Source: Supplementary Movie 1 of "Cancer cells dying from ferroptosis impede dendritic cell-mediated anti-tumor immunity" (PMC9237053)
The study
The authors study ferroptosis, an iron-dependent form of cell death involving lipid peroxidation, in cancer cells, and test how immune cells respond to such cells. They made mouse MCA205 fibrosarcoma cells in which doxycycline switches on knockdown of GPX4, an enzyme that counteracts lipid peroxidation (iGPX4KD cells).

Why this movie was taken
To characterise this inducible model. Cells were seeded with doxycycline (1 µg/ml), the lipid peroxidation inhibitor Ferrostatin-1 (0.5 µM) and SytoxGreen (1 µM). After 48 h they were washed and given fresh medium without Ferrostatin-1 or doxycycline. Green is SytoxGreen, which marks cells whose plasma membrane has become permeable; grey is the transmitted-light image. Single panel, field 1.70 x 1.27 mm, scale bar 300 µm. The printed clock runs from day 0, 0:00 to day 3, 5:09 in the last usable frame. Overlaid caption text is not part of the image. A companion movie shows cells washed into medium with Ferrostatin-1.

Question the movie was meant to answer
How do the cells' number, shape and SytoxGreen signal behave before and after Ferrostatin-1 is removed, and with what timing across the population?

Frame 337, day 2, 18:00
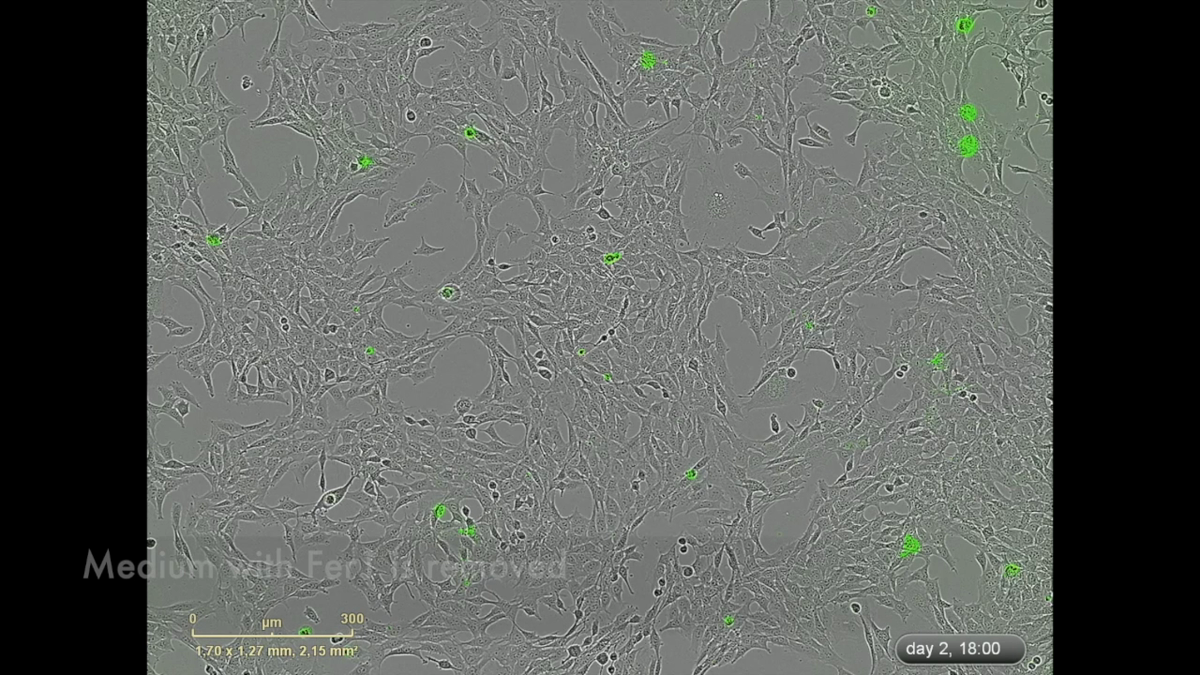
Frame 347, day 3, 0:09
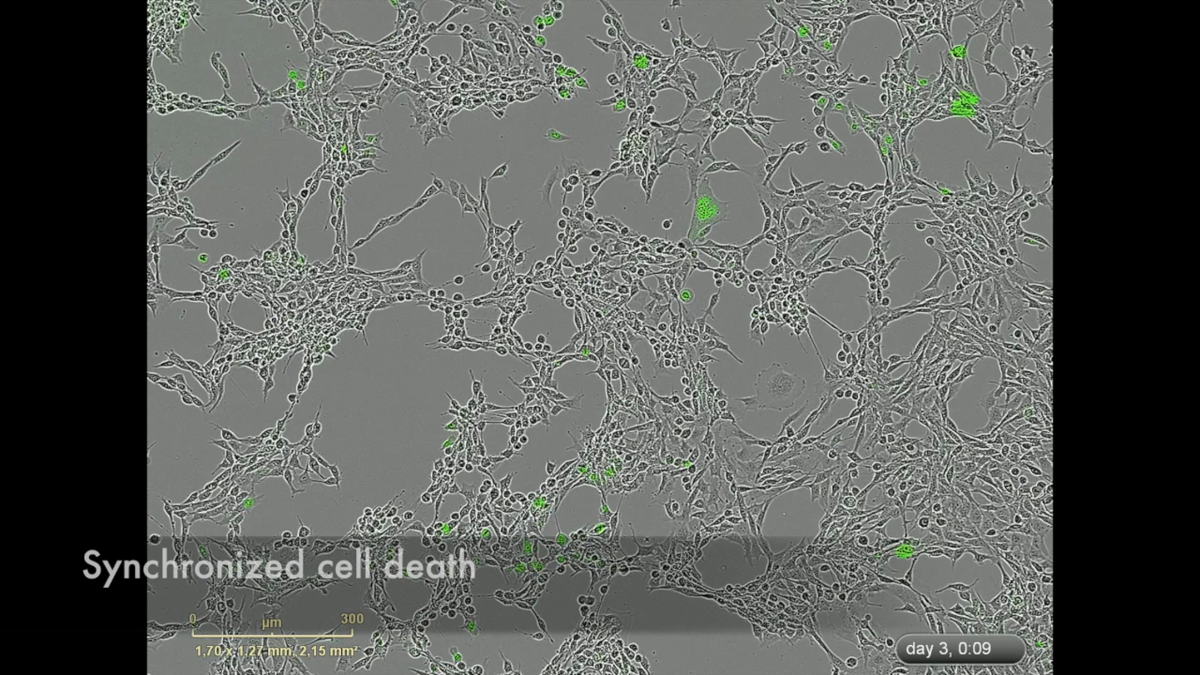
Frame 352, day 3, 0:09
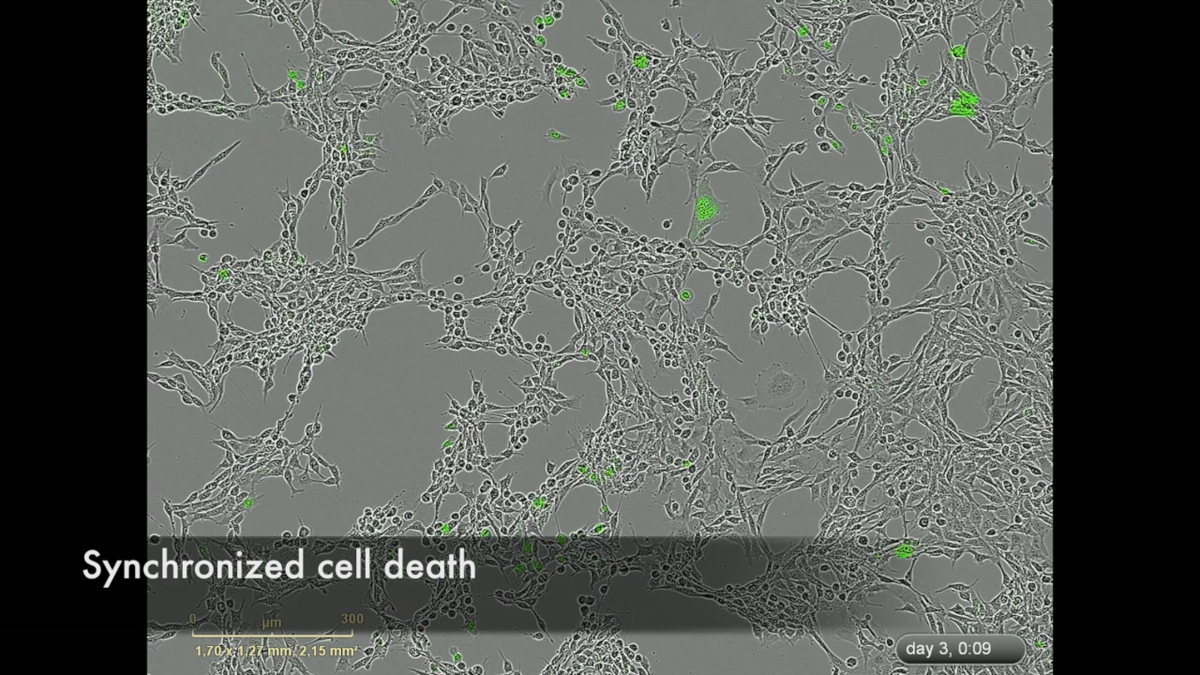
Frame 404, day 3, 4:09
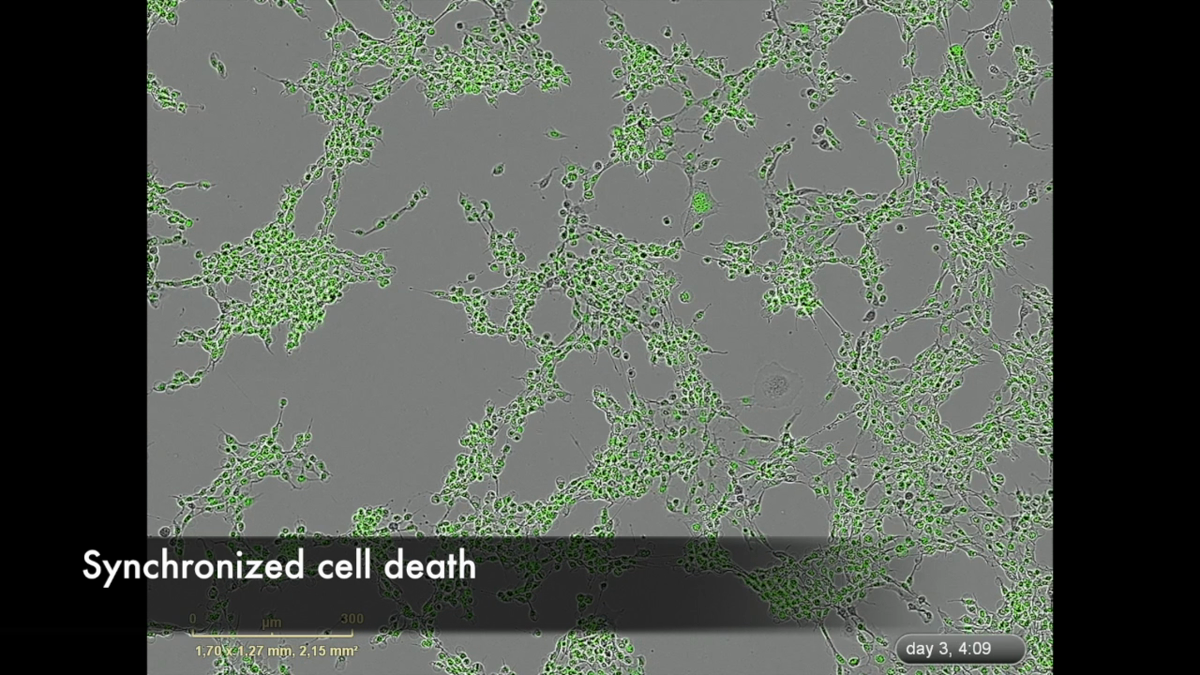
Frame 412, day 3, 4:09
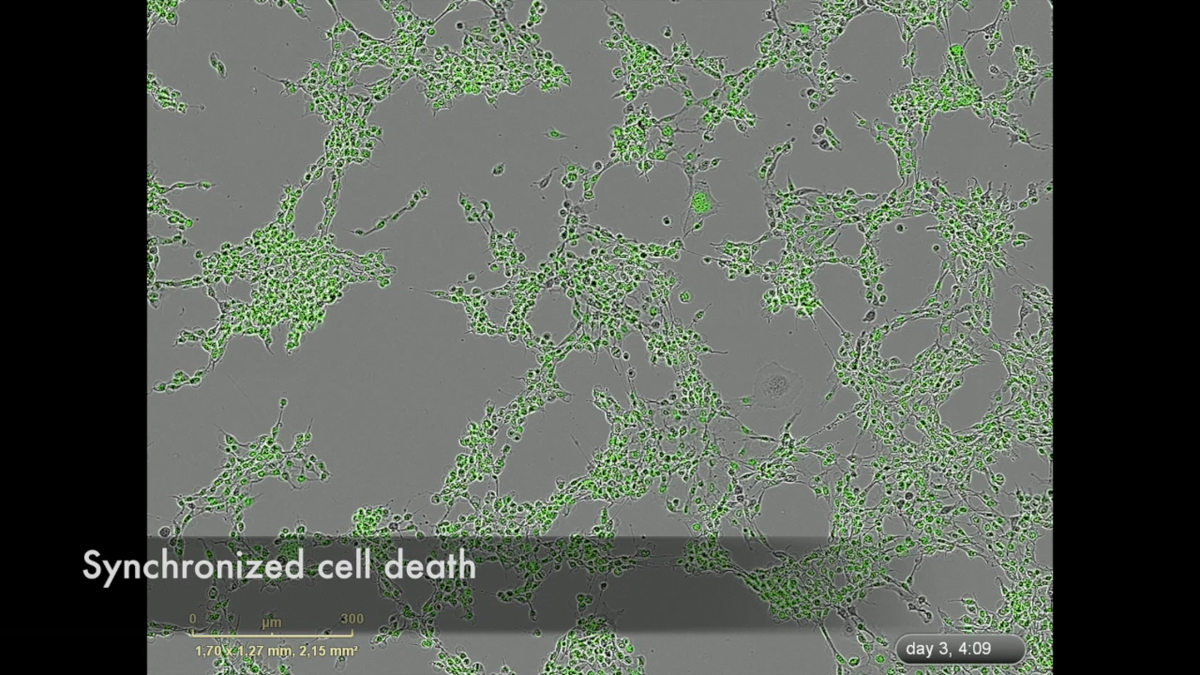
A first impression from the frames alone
Membranes fail almost together across the population after a silent, shape-changing delay. The frames show detected SytoxGreen bodies going from about 40 to 160, 400 and 460 at day 3, 0:09, 1:09, 2:09 and 3:09, then a plateau. The cells had retracted and rounded hours earlier while still excluding dye. The background predicts death once Ferrostatin-1 is gone, and the caption itself calls it synchronized, so death as such is expected. The narrow spread is not explained, because cells should differ in residual GPX4, iron, cell cycle stage and local drug retention. A single trigger wave at the 5.5 µm/min reported elsewhere (PMC11639682) would need about five hours to cross the field. Inference: simultaneous loss of the radical trap starts a common clock, and self-accelerating lipid peroxidation makes the end point sharp; alternatively many foci start and spread locally.

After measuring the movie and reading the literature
Synchronized ferroptotic death with no single travelling front
After a protective drug is washed out, 542 of 721 traced dying tumour cells in one field became leaky within the same two hours with no front crossing the field; the source paper already reports this synchronized death, and hourly images cannot show what makes it synchronous.

What came out against the finding comes first. The reader missed one image, at 23:09 (frames 339-343), where most cells are still flat; rounding is first widespread at 0:09, so it leads dye entry by about one to three hours, not by many. The early retraction into strands is mostly a response to washing: the control kept in ferrostatin-1 retracts too, its empty area doubling from 20 to 40%, and then re-spreads. The length of the silent delay cannot be read, because the wash falls in an unrecorded five-hour gap. Minute-scale imaging, a lipid probe, isolated cells and a second well are not available, so no cause of the synchrony can be tested here.

What is seen is a steep, shared loss of membrane integrity. There are only seven images after the wash, one per hour. Dye-positive bodies go 35, 52, 257, 722, 858, 824 before the sheet detaches. Of 721 nuclei dyed at 4:09 and traced back, 542 became positive between 0:09 and 2:09, with a spread of about 0.8 h. The one control movie shows no such rise.

No single front crosses the field: position explains only 5-7% of timing, and early and late cells are mixed in most regions. Crowding has no effect. Neighbours are nevertheless slightly alike (correlation about 0.1-0.17 at 20-40 µm, 0.06-0.08 at 80-150 µm), and the lower right is late. Clean spreading from scattered foci predicts far higher values (0.74-0.97 at 30-40 µm). But if each cell also varies by 0.75-1 h on its own, many fast-spreading foci look like the data, so local spread remains possible. The 38 sparsest cells are, if anything, more scattered (SD 0.98 against 0.78 h), which does not help the idea of a precise clock inside each cell. A common start with mostly cell-to-cell variation is the preferred reading, at about 60%; self-accelerating oxidation is untested.

The result is largely in the source paper, which calls the death synchronized, plots its course, shows a flat, rounded and then stained cell, and finds the point of no return at 2 h; its supplementary figure shows Fer1 rescue. The nearest outside paper, on ferroptotic waves, already states that ordered spread was absent after GPX4 inhibition in some lines. Rounding before rupture is known. What remains is a modest single-field measurement.

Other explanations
1. One travelling front: about 2%. A simulated planar front at 5.5 µm/min gives r 0.96 at 40-80 µm in the 80-150 neighbourhood and 0.50 at 300-600 µm; observed about 0.1 or less and 0.00-0.01.
2. Many foci with local spread: about 20% as the main driver. Without cell jitter, asynchronous foci (5-200 starts, 1-5.5 µm/min) give r 0.74-0.97 at 30-40 µm, 0.63-0.93 at 40-80 and 0.30-0.86 at 80-150, well above the data, so clean local spreading is rejected. With 0.75-1 h jitter the many-foci, fast-spread version is not excluded, though its total SD (0.88-1.1 h) is somewhat above the observed 0.8. Foci starting together within one hour would also be invisible: the 30-foci control in a check returned r about 0.
3. Shared local conditions (sister cells, uneven washing or drug retention): about 15% as the main driver, plausible as a contributor; it fits the late lower right. Not tested.
4. Washing damage as the cause of death: about 2%; the washed Fer1 control recovers. Washing does explain the early retraction.
5. Counting or display artefact: about 1%; three thresholds agree and background green stays at 2-3 grey levels.

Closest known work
PMC9237053 (source, opened): same cells, same synchronized death, rounding before dye, point of no return; lacks single-cell and spatial statistics. PMC11639682 (opened), nearest outside paper: trigger waves at 5.5 µm/min after xCT suppression; states that ordered death was absent after GPX4 inhibition in some lines tested. Same: no travelling front when GPX4 is lost. Different: knockdown with Fer1 withdrawal in mouse fibrosarcoma. PMC8167089 (opened): single cells show lipid oxidation, calcium rise and rounding before dye entry with drugs. Left as new: only a number for spread and weak neighbour similarity in one field.

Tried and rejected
Rounding many hours before dye: rejected on the missed 23:09 image. Retraction as a ferroptotic sign: rejected, present in the control. Density dependence: none found. Contrast at 0:09 as predictor of order: rho -0.05. r of 0.34-0.43 at 10-20 µm: not trusted (double peaks, bleed-through). Isolated-cell test in a check (n=111, 25 µm) was too lenient; repeated at 35-60 µm, where numbers fall to 38, 14 and 4 and give no support for tighter timing. Strong exclusion of multi-focus spread: withdrawn after adding jitter to the simulation. Dark-spot cell count: insensitive, unused. Five searches gave no closer outside paper.

